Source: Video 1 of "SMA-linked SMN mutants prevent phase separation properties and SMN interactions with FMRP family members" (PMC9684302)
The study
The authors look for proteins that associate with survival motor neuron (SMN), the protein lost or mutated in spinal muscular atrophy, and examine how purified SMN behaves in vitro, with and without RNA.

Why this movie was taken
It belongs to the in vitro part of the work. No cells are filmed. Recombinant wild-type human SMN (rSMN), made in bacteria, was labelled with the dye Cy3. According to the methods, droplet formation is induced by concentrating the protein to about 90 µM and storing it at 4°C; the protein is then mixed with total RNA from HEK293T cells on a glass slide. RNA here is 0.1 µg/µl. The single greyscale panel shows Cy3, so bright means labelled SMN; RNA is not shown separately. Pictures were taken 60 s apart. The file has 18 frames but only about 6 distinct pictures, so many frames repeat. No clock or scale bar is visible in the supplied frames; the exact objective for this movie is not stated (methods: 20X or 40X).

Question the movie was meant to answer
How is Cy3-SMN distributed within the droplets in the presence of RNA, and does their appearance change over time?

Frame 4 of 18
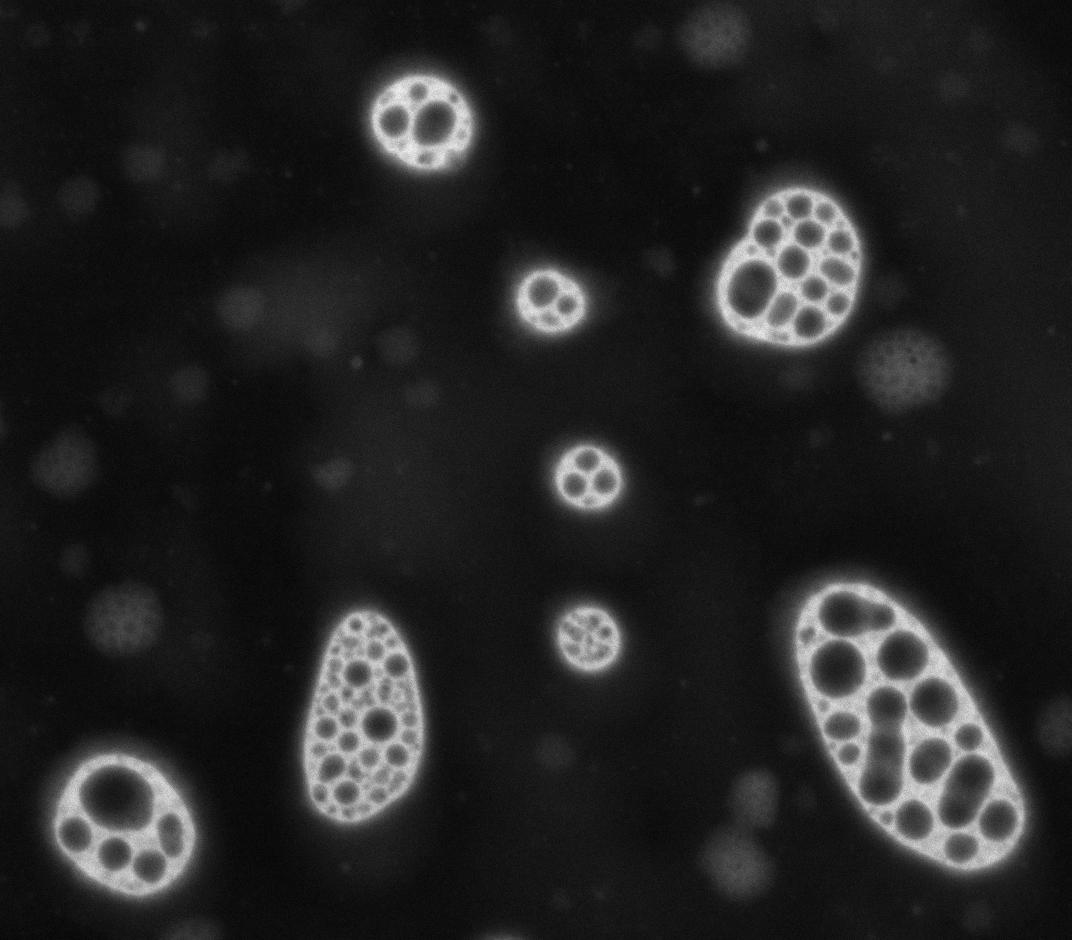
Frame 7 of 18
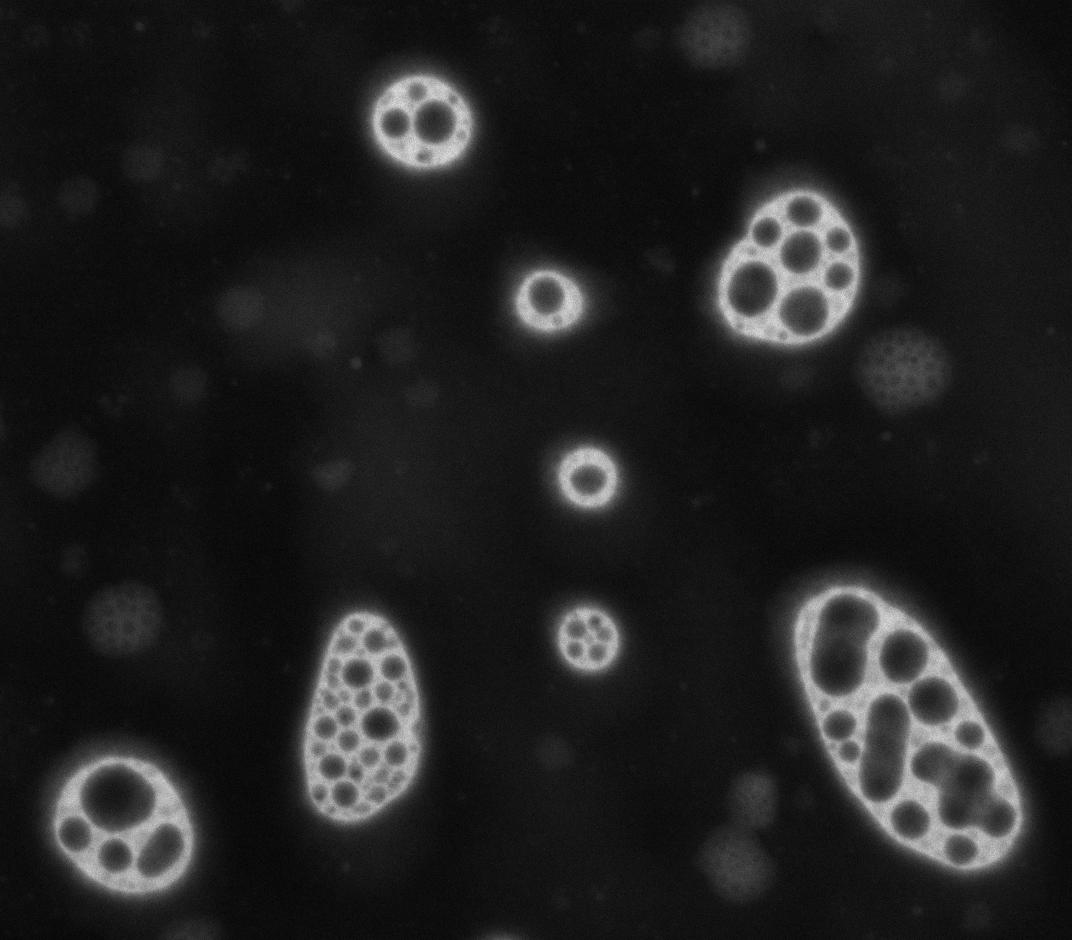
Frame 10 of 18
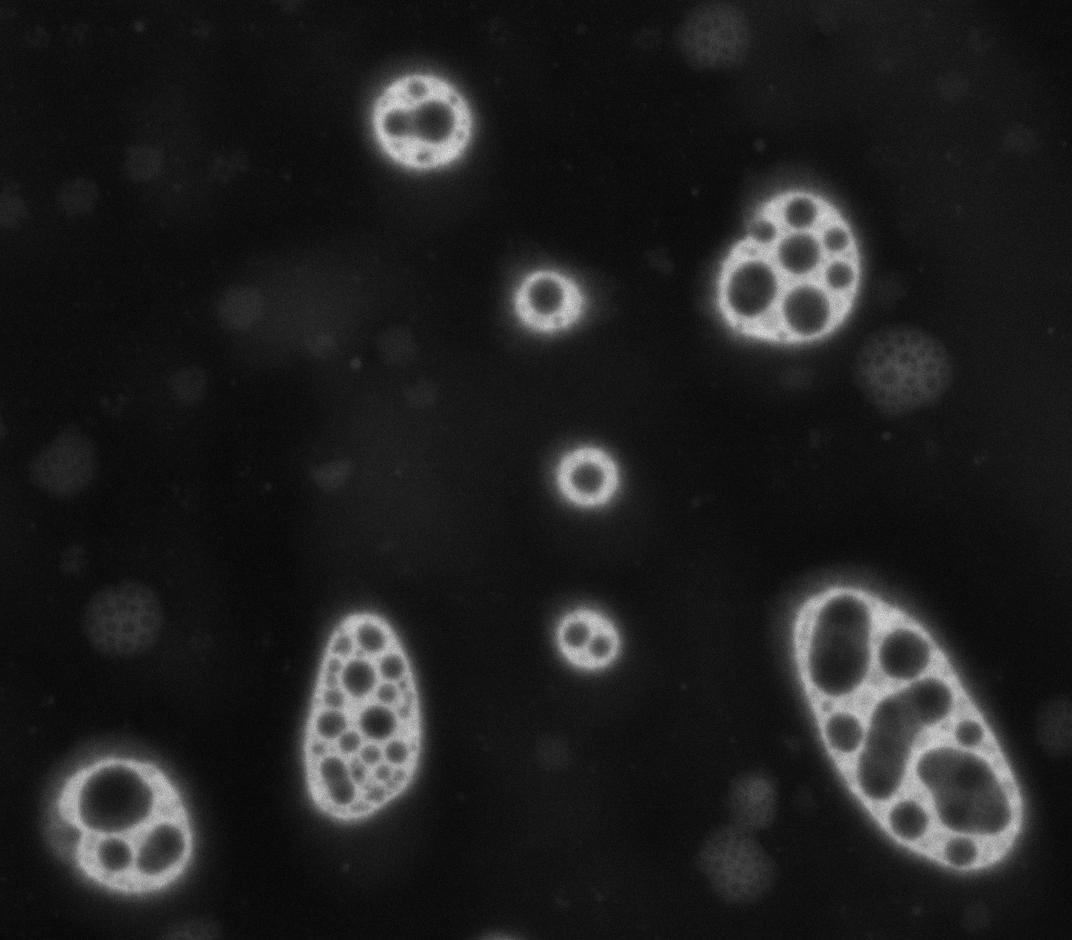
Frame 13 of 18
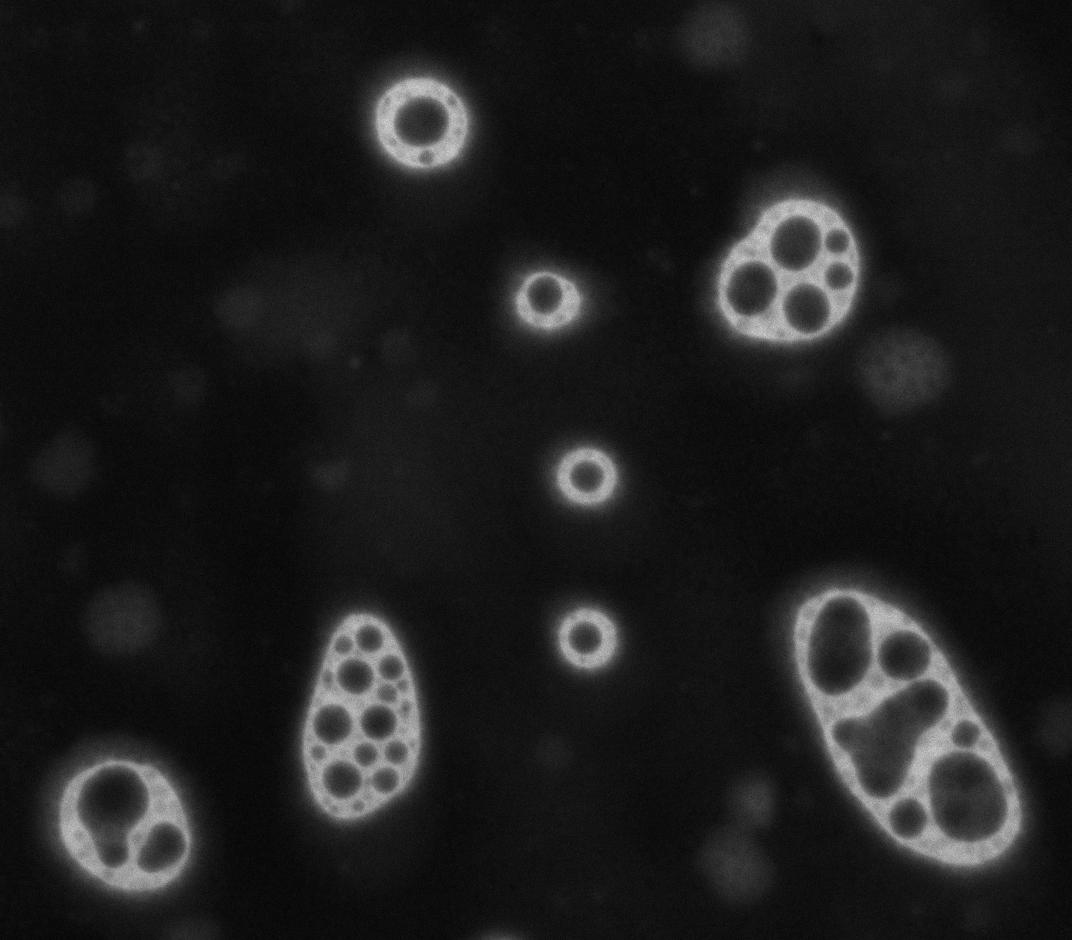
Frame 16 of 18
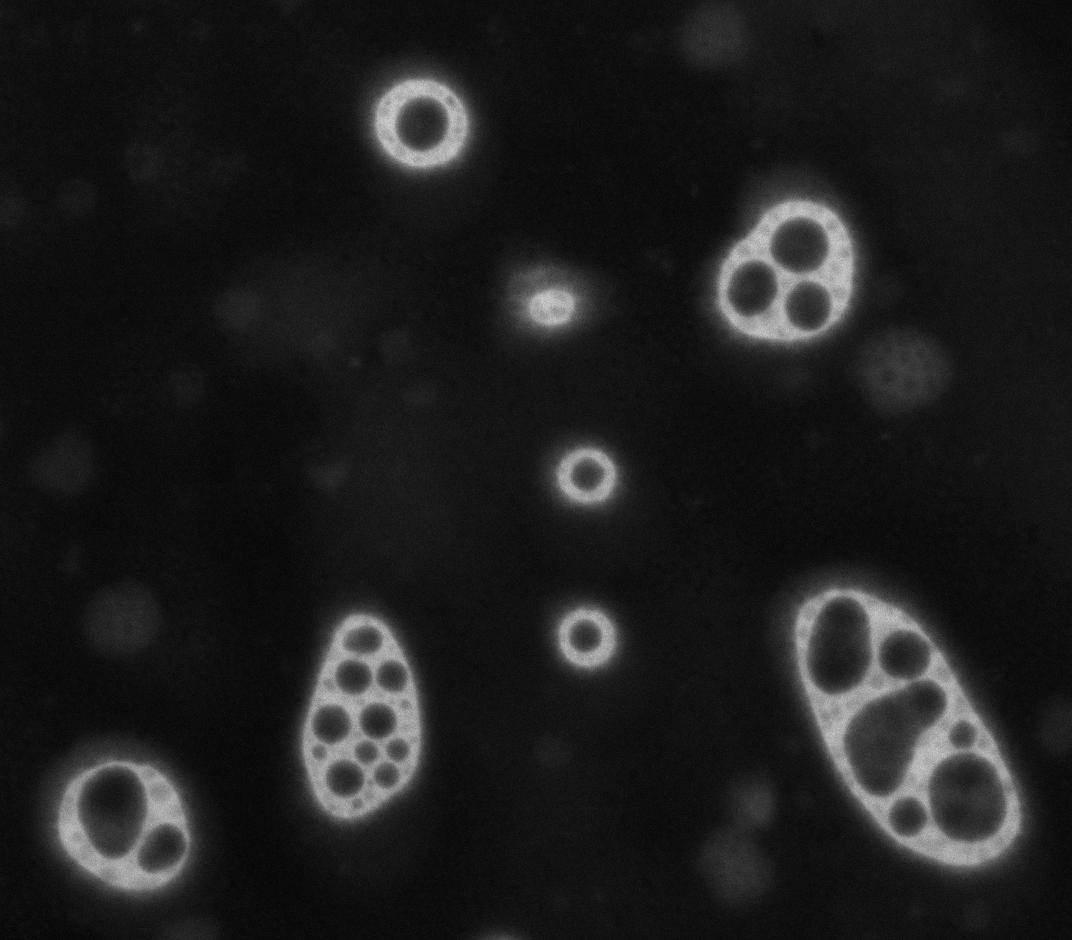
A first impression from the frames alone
One-step collapse of a hollow SMN shell after its wall thinned. Frames: this droplet has a single off-centre vacuole under a thin wall, which becomes thinner by frame 13. At frame 16 it is a compact bright body with haze on the former thin-wall side. Its neighbours with centred vacuoles persist. Inference: the wall probably drained and burst, and surface tension pulled the SMN together. This would make a single-vacuole shell metastable, with vacuole centring affecting its lifetime. The haze could be a residual film on glass or out-of-focus SMN. There is only one clear case, and the intermediate stages fall between pictures.

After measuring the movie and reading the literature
A hollow SMN droplet pops and collapses
In one of four ring-shaped SMN protein droplets, the single watery hole vanished between two pictures a minute apart and the droplet became a smaller compact blob, most likely because its thinnest side broke open, although the break itself was not filmed.

What cannot be tested comes first. There is one movie, one picture per minute, one focal plane and no tracer for the outside solution. The rupture is therefore inferred, and a roll of the droplet cannot be tested.

The droplets are SMN/RNA bodies full of SMN-poor holes, which merge until small droplets are rings with one hole. One of four such rings collapsed. Between the fifth and sixth pictures its outline lost 41% of its area, against 2-3% in its small hollow neighbours, its hole disappeared, and a compact body remained on the formerly thick side. Its thinnest wall had been falling at all three thresholds tried, for example 13.0, 12.0, 8.9 px. Fluorescence fell only slightly more than in neighbours, 0.964 against 0.971-0.985, so most of the protein was rearranged. Blurring the previous picture does not reproduce the change (residual 0.206), although the same test recovers a synthetic defocus (0.044).

Opening through the thin wall fits best. Two larger droplets show a rim hole that is closed, then an open hazy notch, then filled. They look like the missing intermediate, but those droplets did not collapse.

Several measurements limit the claim. Walls of 7-8 px stayed closed in the upper-right, lower-left and big droplets. Two rim holes in the upper-right droplet vanished without a notch, by merging, popping or leaving the plane. The upper edge of the compact body is softer than control edges. The frame-to-frame change, though the largest measured, is not far above ordinary merging, 0.239 against 0.201. So a thin wall may permit popping but does not time it, and the proposal that hole centring sets lifetime rests on one event. The haze may be out-of-focus protein or a film on glass.

The paper says only that sub-compartments 'appeared and seemed very dynamic'. Its droplet figures (5, 6, S5, S6) and the review-history page with droplet images are stills without bursting. The nearest known result describes the same sequence in fuelled peptide droplets: the vacuole is expelled when the surrounding layer is too thin, 'leading to the collapse of the spherical shell into a droplet' (PMC10582082). Loss of trapped droplets to the outside is known in passive condensates (PMC9908939), and popping at the interface in DNA droplets (PMC10275875). What is left is one apparent instance in SMN/RNA droplets: a new case of a known kind, of modest interest.

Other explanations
1. Tilt/roll or non-uniform focus change with an intact vacuole (about 11%). For: conserved widefield signal, haze, softer upper edge of the compact body (0.064 against 0.082-0.088). Against: uniform defocus fails (0.206 against 0.044 control), lower edge stays sharp (0.088), neighbours unchanged. Roll itself: not testable.
2. Refilling or loss of the vacuole without rupture (about 5%). For: two isolated rim vacuoles on the right of the upper-right droplet, 431 and 535 px at f13, vanish by f16 with no notch, while the nearest large vacuole gains 448 px; merging, popping or leaving the plane are all possible. This corrects my first draft, which said no such vacuole was lost. Against: it does not explain the 41% loss of outline.
3. Splice, field shift or display artefact (under 1%). Against: drift at most 0.6 px, other objects continue, no saturation.
4. Wall torn by contact or spreading on glass/coverslip: a variant of rupture, not excluded. The authors say the coverslip often deforms droplets.

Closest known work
Nearest: PMC10582082 (opened): in chemically fuelled peptide coacervate shells, vacuoles fuse into one and 'the vacuole interior could also be expelled if the surrounding coacervate phase was too thin, leading to the collapse of the spherical shell into a droplet (Fig. 2e)'. Same sequence and same thin-wall condition; seen during fuel-driven dissolution. Left as new: one apparent instance in SMN/RNA droplets without added fuel.
PMC9908939 (opened): trapped droplets fuse with each other and with the surrounding dilute phase in passive condensates; no single-shell collapse in the passages read.
PMC10275875 (opened): vacuoles in enzyme-treated DNA droplets pop at the interface, often placed off-centre.
PMC13627572 (opened): cellular SMN condensates, no bursting in the passages read.
PMC10870063 (opened): vesicle-like coacervates, no burst in the passages read.
PMC8894376: hollow RNA-containing condensates, abstract opening only.

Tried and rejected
Repeats, drift, saturation: do not explain it. Uniform defocus: rejected with a positive control. Integrated signal as a test of rupture against defocus: not discriminating in widefield. Fixed wall threshold for popping: rejected; walls of 6-8 px preceded notches but 7-8 px also survived. Low eccentricity as protection: not testable with one burst. Right-hand rim vacuoles of the upper-right droplet and losses in the big droplet: ambiguous between merging and popping, not counted. Slivers of 3 px at rims in a check are segmentation errors, ignored. My first draft's statement that no isolated vacuole was lost without rupture was wrong and is withdrawn.

